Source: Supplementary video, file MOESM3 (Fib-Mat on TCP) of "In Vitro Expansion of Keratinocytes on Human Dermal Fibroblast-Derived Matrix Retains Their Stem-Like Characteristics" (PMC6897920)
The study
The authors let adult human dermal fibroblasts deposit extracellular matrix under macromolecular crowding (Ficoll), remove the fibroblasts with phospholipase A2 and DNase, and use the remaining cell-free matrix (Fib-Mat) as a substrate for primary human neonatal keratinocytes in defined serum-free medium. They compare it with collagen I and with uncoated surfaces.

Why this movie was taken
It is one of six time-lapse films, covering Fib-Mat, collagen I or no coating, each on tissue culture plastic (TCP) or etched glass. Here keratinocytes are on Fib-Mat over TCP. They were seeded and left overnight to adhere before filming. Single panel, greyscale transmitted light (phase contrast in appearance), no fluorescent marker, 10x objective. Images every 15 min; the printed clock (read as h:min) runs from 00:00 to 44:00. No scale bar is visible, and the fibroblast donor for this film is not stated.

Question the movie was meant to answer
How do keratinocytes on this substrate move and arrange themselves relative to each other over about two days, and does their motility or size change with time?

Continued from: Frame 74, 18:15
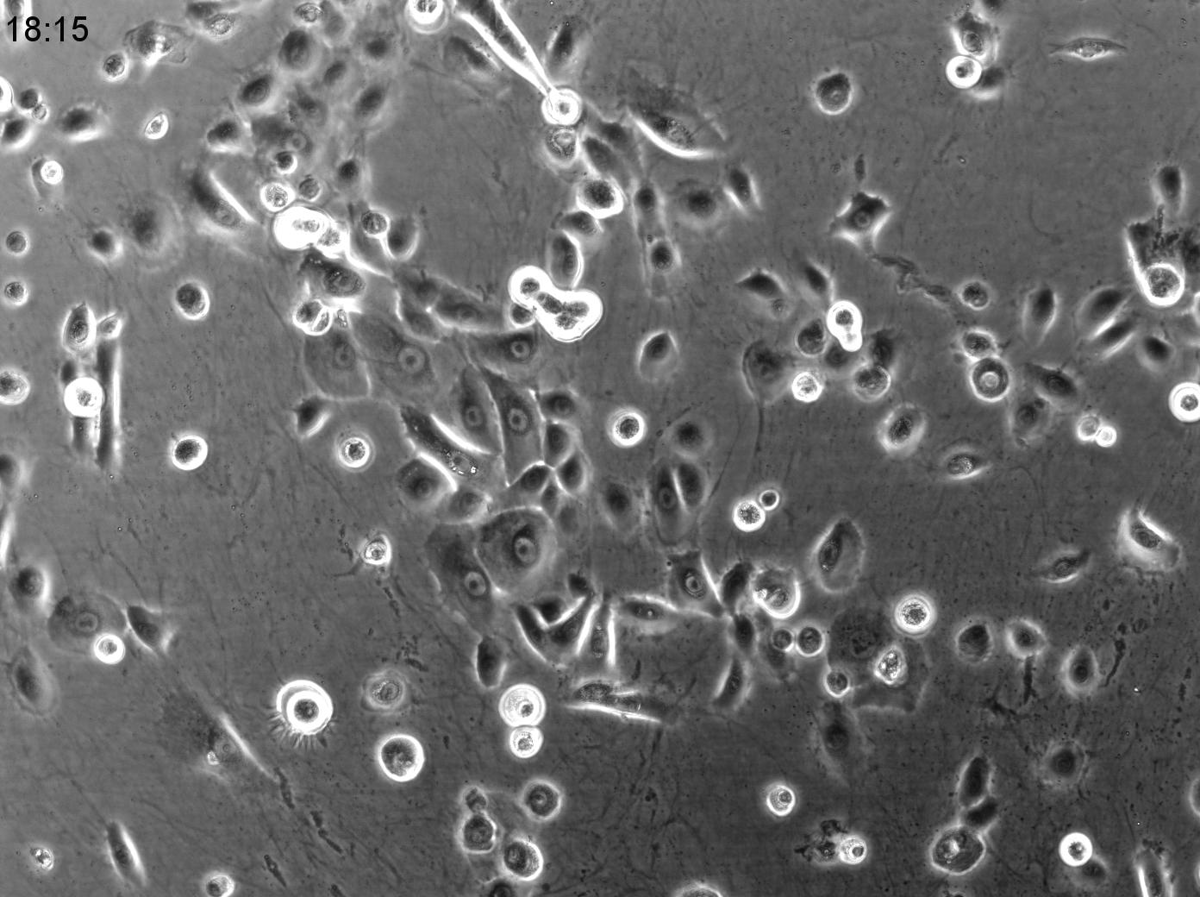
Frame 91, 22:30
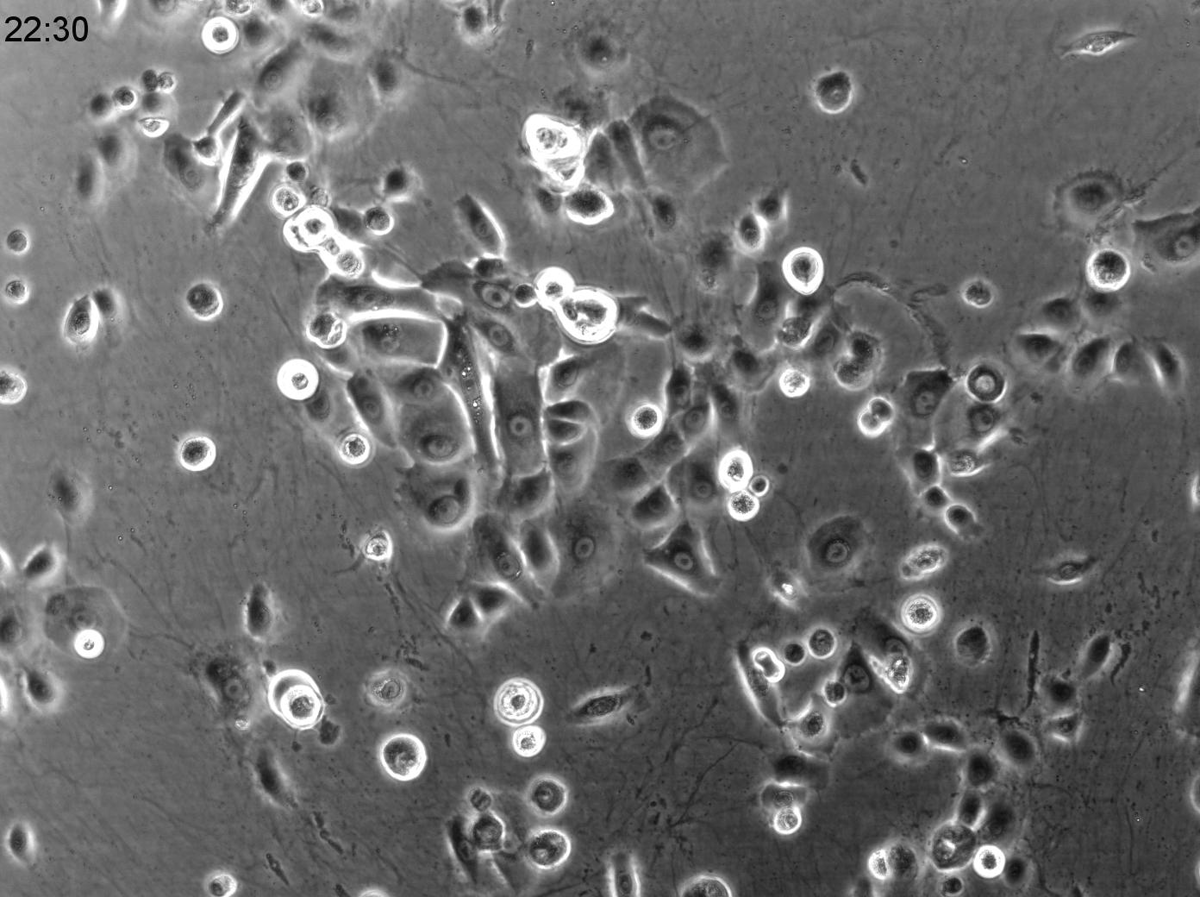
The keratinocytes have drawn back into a more compact central patch, repeating the cycle of opening and closing. The lower chain breaks up by 19:45, a gap separates the patch from the lower-right cluster by 20:30, and small cells pack toward the right-hand group, meeting along straight borders by 22:30.

Size and speed now seem linked: one broad flat cell near the patch centre hardly moves all interval and others drift slowly, while small neighbours keep changing partners. Larger adhesive area may slow cells, but crowding could too. The granular cell stretches into a long spindle again, so its spreading remains reversible.

The cable shortens and thickens by 21:00, then collapses into a rounded mass by 22:30, probably by contraction after an anchor gave way. Near the right-hand group, a dark matrix-like streak is drawn into a long arc, showing cells probably pull loose material too. The passenger near the left edge reaches the patch, still round.

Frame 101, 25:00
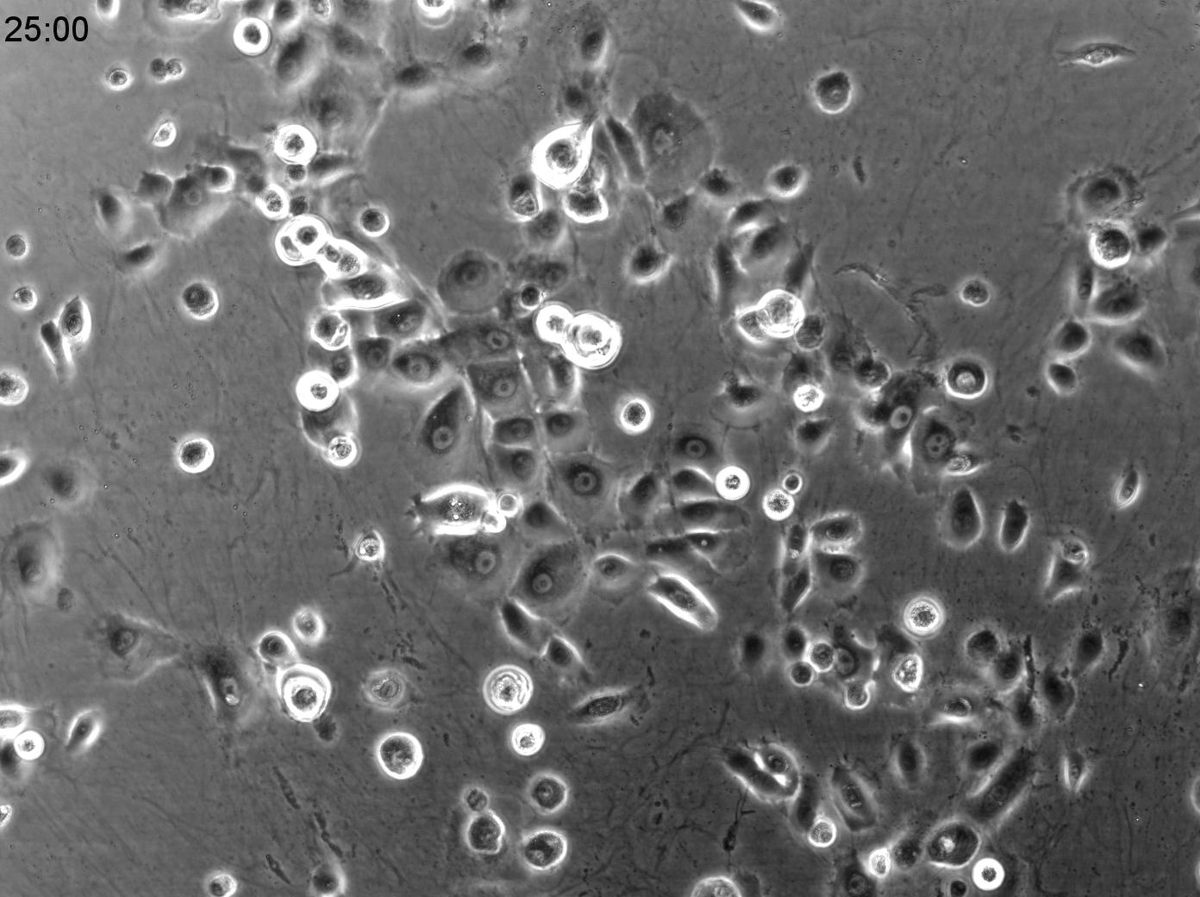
The central keratinocytes are reshaping their colony again rather than consolidating it. On the right side of the patch, small cells move away and turn into a stack of flattened crescents along the lower edge. This leaves a round cell alone on open matrix by 25:00, even though spread neighbours surrounded it earlier. The broad flat cell at the lower margin only creeps about a cell width while its small neighbours rearrange, again suggesting that larger cells move more slowly.

Being broad does not mean a cell has stopped cycling, though. A broad flat cell between the patch and the lower-right cluster rounds up at 23:00–23:15, and two flatter cells lie at that spot by 24:15, a probable division, although arriving crawlers blur their ancestry.

The granular cell stays a long spindle until 24:30, then contracts into a thick, bright body with ragged edges by 25:00, probably as its rear adhesions release under actomyosin tension. Death cannot yet be excluded. Small crawlers elsewhere show no obvious slowing.

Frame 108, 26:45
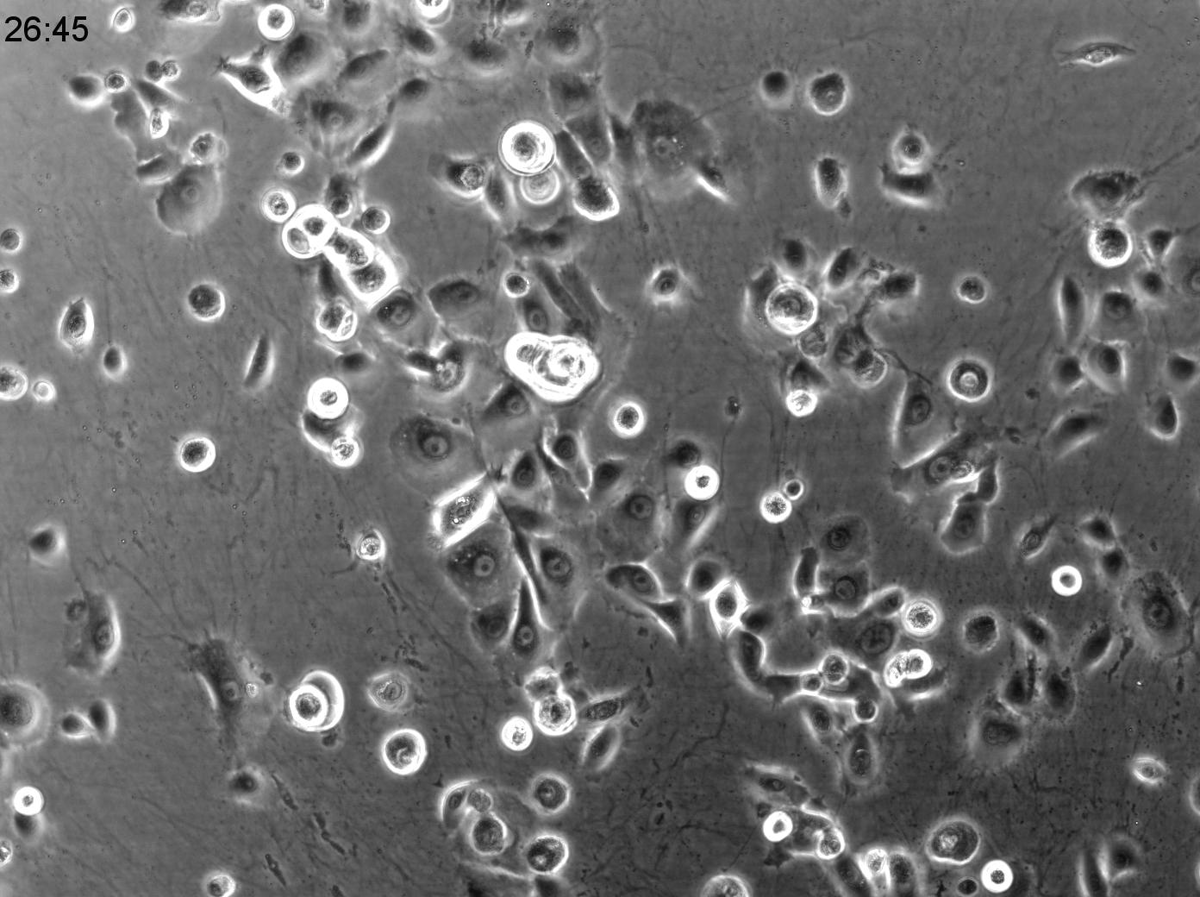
The central keratinocytes now pull their compact packing apart into elongated streams. Small straight-bordered cells give way to thin, stretched ones, and a chain reaches the lower-right cluster by 26:00, thins, then links again by 26:45. Broad flat cells shift about a cell width or less, again the slower class, though crowding could contribute.

The granular cell did not die after contracting: it spreads into a ragged polygon by 25:15 and is a thick spindle by 26:45. This favours cycles of adhesion and actomyosin contraction.

The round doublet below the patch, which had stayed together and nearly fixed since the start, now comes apart. Small crawlers touch its larger upper member by 25:15–25:30; that cell is nudged one way, then moved back by more than its own width by 26:30 without flattening, while the untouched lower member hardly moves. The upper cell is probably another passenger, and the pair were two separate round cells rather than an unfinished division.

The dark arc beside the right-hand group crumples into it between 25:15 and 25:30, leaving its former site clear. Cells are therefore probably gathering loose matrix or fibroblast residue by traction. Small crawlers have not visibly slowed.

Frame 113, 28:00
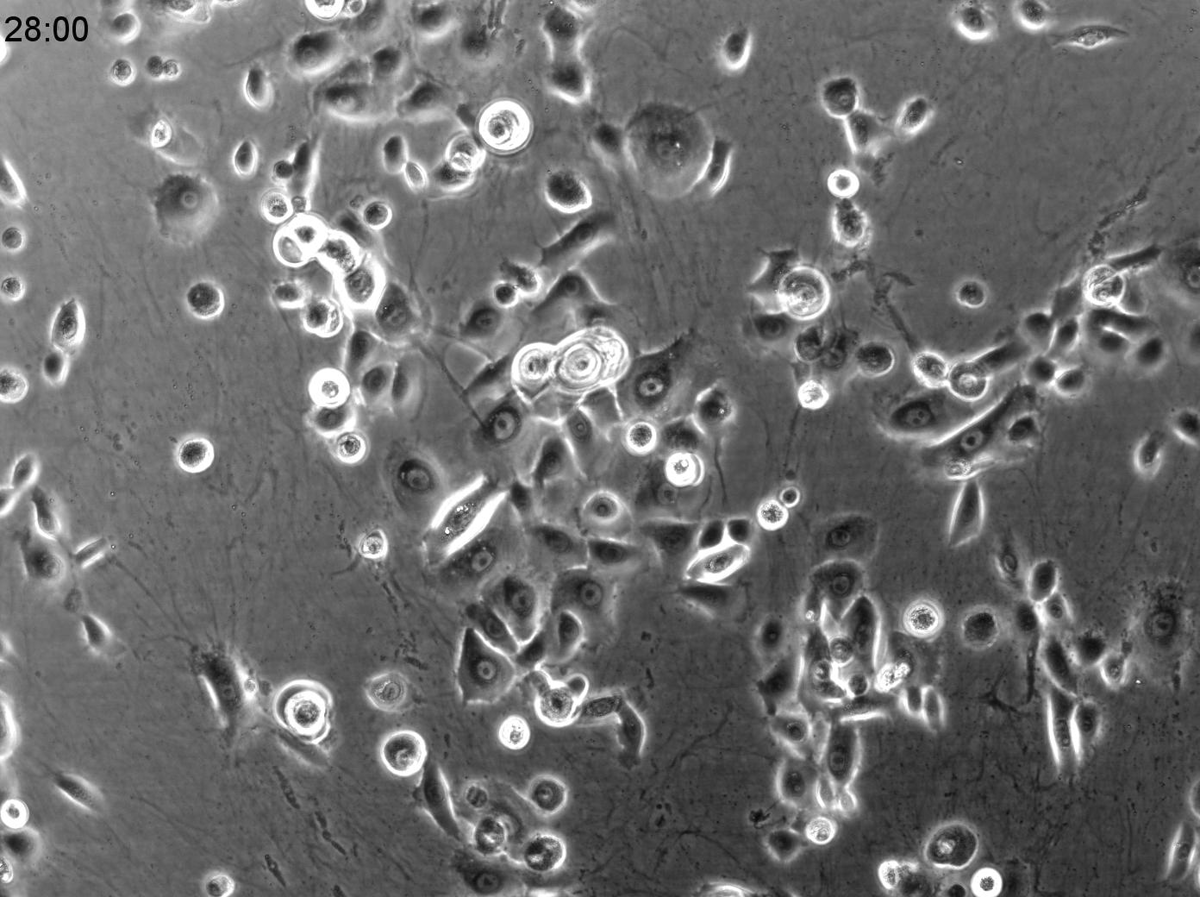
The keratinocytes keep recycling their contacts while dividing among moving neighbours. Between the central patch and the lower-right cluster, two adjacent cells round up by 27:30. The upper becomes two small cells by 27:45, a probable division, while the lower stretches into a bright spindle by 28:00 without visibly splitting. Rounding alone therefore still does not predict mitosis. A round cell farther right is a doublet by 27:00 and soon flattens, another probable division.

The chain joining patch and lower-right cluster is gone by 28:00, and that cluster draws out into a column of small cells. Meanwhile, crawlers from the right-hand side line up into a new chain, reaching an isolated round cell that has not moved; contact may still move it later.

The broad disc-shaped cell above the patch stays in place as small neighbours circulate, again the slow class. The granular cell merely lengthens and narrows. Small crawlers show no slowing.

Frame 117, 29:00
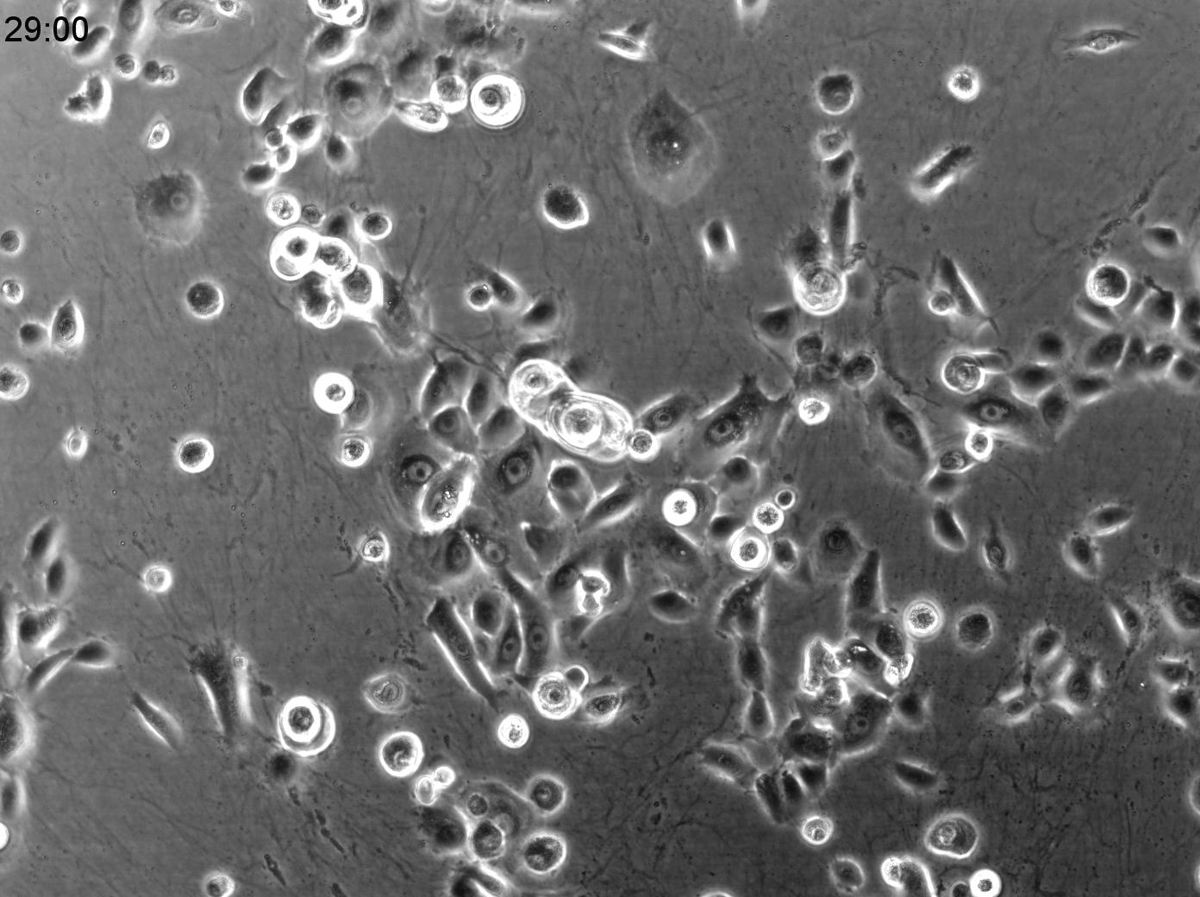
The keratinocytes keep remodelling the patch, and they rebuild the link to the lower-right cluster within the hour: scattered crawlers line up from about 28:30 into a narrow chain by 28:45. Polygonal cells at the patch's lower left become parallel spindles, so alignment, like compaction, is temporary.

The round cells clumped on the patch's upper edge stay together as they shift about a cell length deeper and swing to a new orientation. They probably stick to one another and are carried by spread cells around or beneath them, while isolated round cells remain fixed.

Within the patch, a cell rounds by 28:45 and is dumbbell-shaped at 29:00, probably in cytokinesis. The bright spindle noted earlier flattens by 28:30, then apparently rounds again without dividing, suggesting reversible de-adhesion. The granular cell shortens and widens too.

The broad disc-shaped cell becomes a teardrop as its small neighbours leave; it barely moves, but its edge is not inert.

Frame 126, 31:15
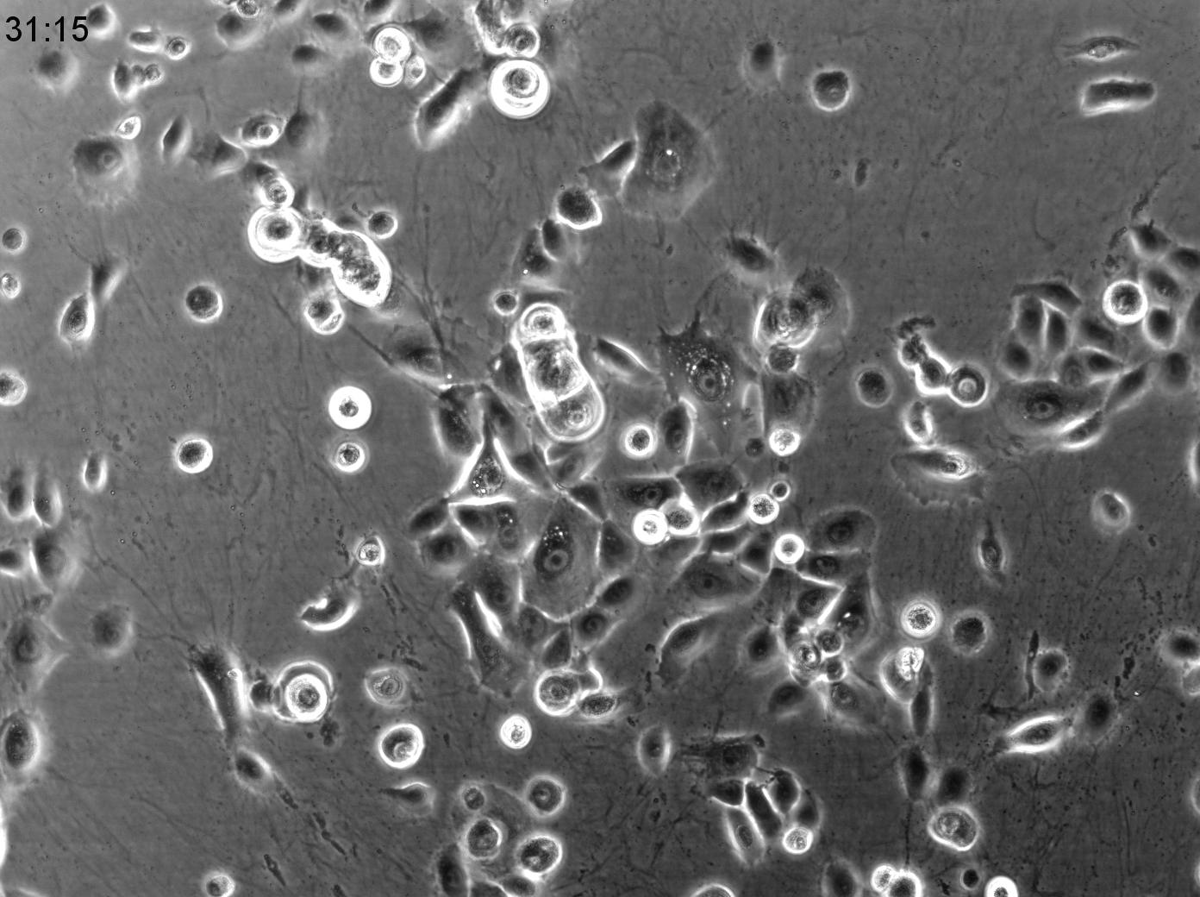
The keratinocytes swing back from parallel spindles to tight packing, and this time the central patch and lower-right cluster merge into one colony. Gaps close from about 30:30, and by 31:15 polygonal cells meet along straight borders around a broad flat cell that probably widened as it moved in. Opposed pulling at cadherin contacts could straighten these borders, but earlier ones came apart within hours. The join to the right-hand group has meanwhile opened, so cohesion remains local.

The granular cell rounds at 30:30, then becomes a taut three-pointed body by 31:15, suggesting contraction against anchors to neighbours or matrix. The clumped round cells swing upright as a unit, leaving behind a small round cell that had touched them, so only some contacts carry passengers. The dumbbell-shaped cell is replaced by small flat cells at 29:30, consistent with completed division.

A new chain of small crawlers reaches the broad disc-shaped cell, which again barely moves.

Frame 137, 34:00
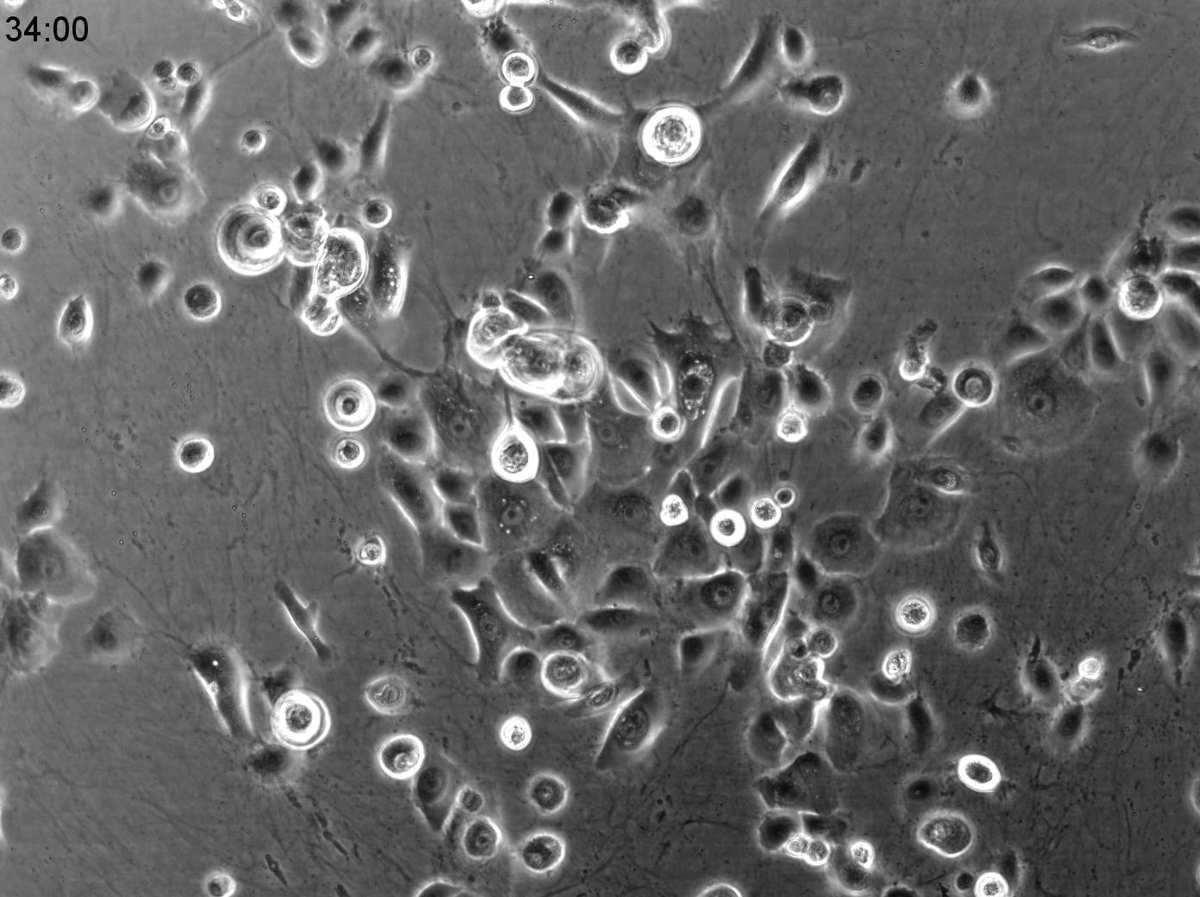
The central keratinocytes keep their colony this time: it stays joined to the lower-right cluster for nearly three hours while members still shuffle. More of them become broad and thin, both in the colony and in the right-hand group. This suggests firmer spreading on the matrix, though earlier spreading reversed. Small crawlers remain quick, and a cell at the colony's left side rounds by 31:45 and becomes a doublet by 32:30, a probable division.

A ragged, granular keratinocyte near the round-cell clump collapses into a bright ball by 31:45, then extends a spiky margin by 32:15 and is well spread again by 33:00, without dividing. The other granular cell, the earlier three-pointed one, becomes a teardrop on a thin tail and stays so, perhaps tethered by a retained adhesion. Two separate cells therefore show this contractile behaviour.

The clumped round cells pivot to lie flat as a unit. The large round body left by the collapsed cable travels about three cell lengths beside spread crawlers onto the broad disc-shaped cell, which narrows and is largely hidden beneath it. It is still round after more than nine hours, so it behaves as another passenger.

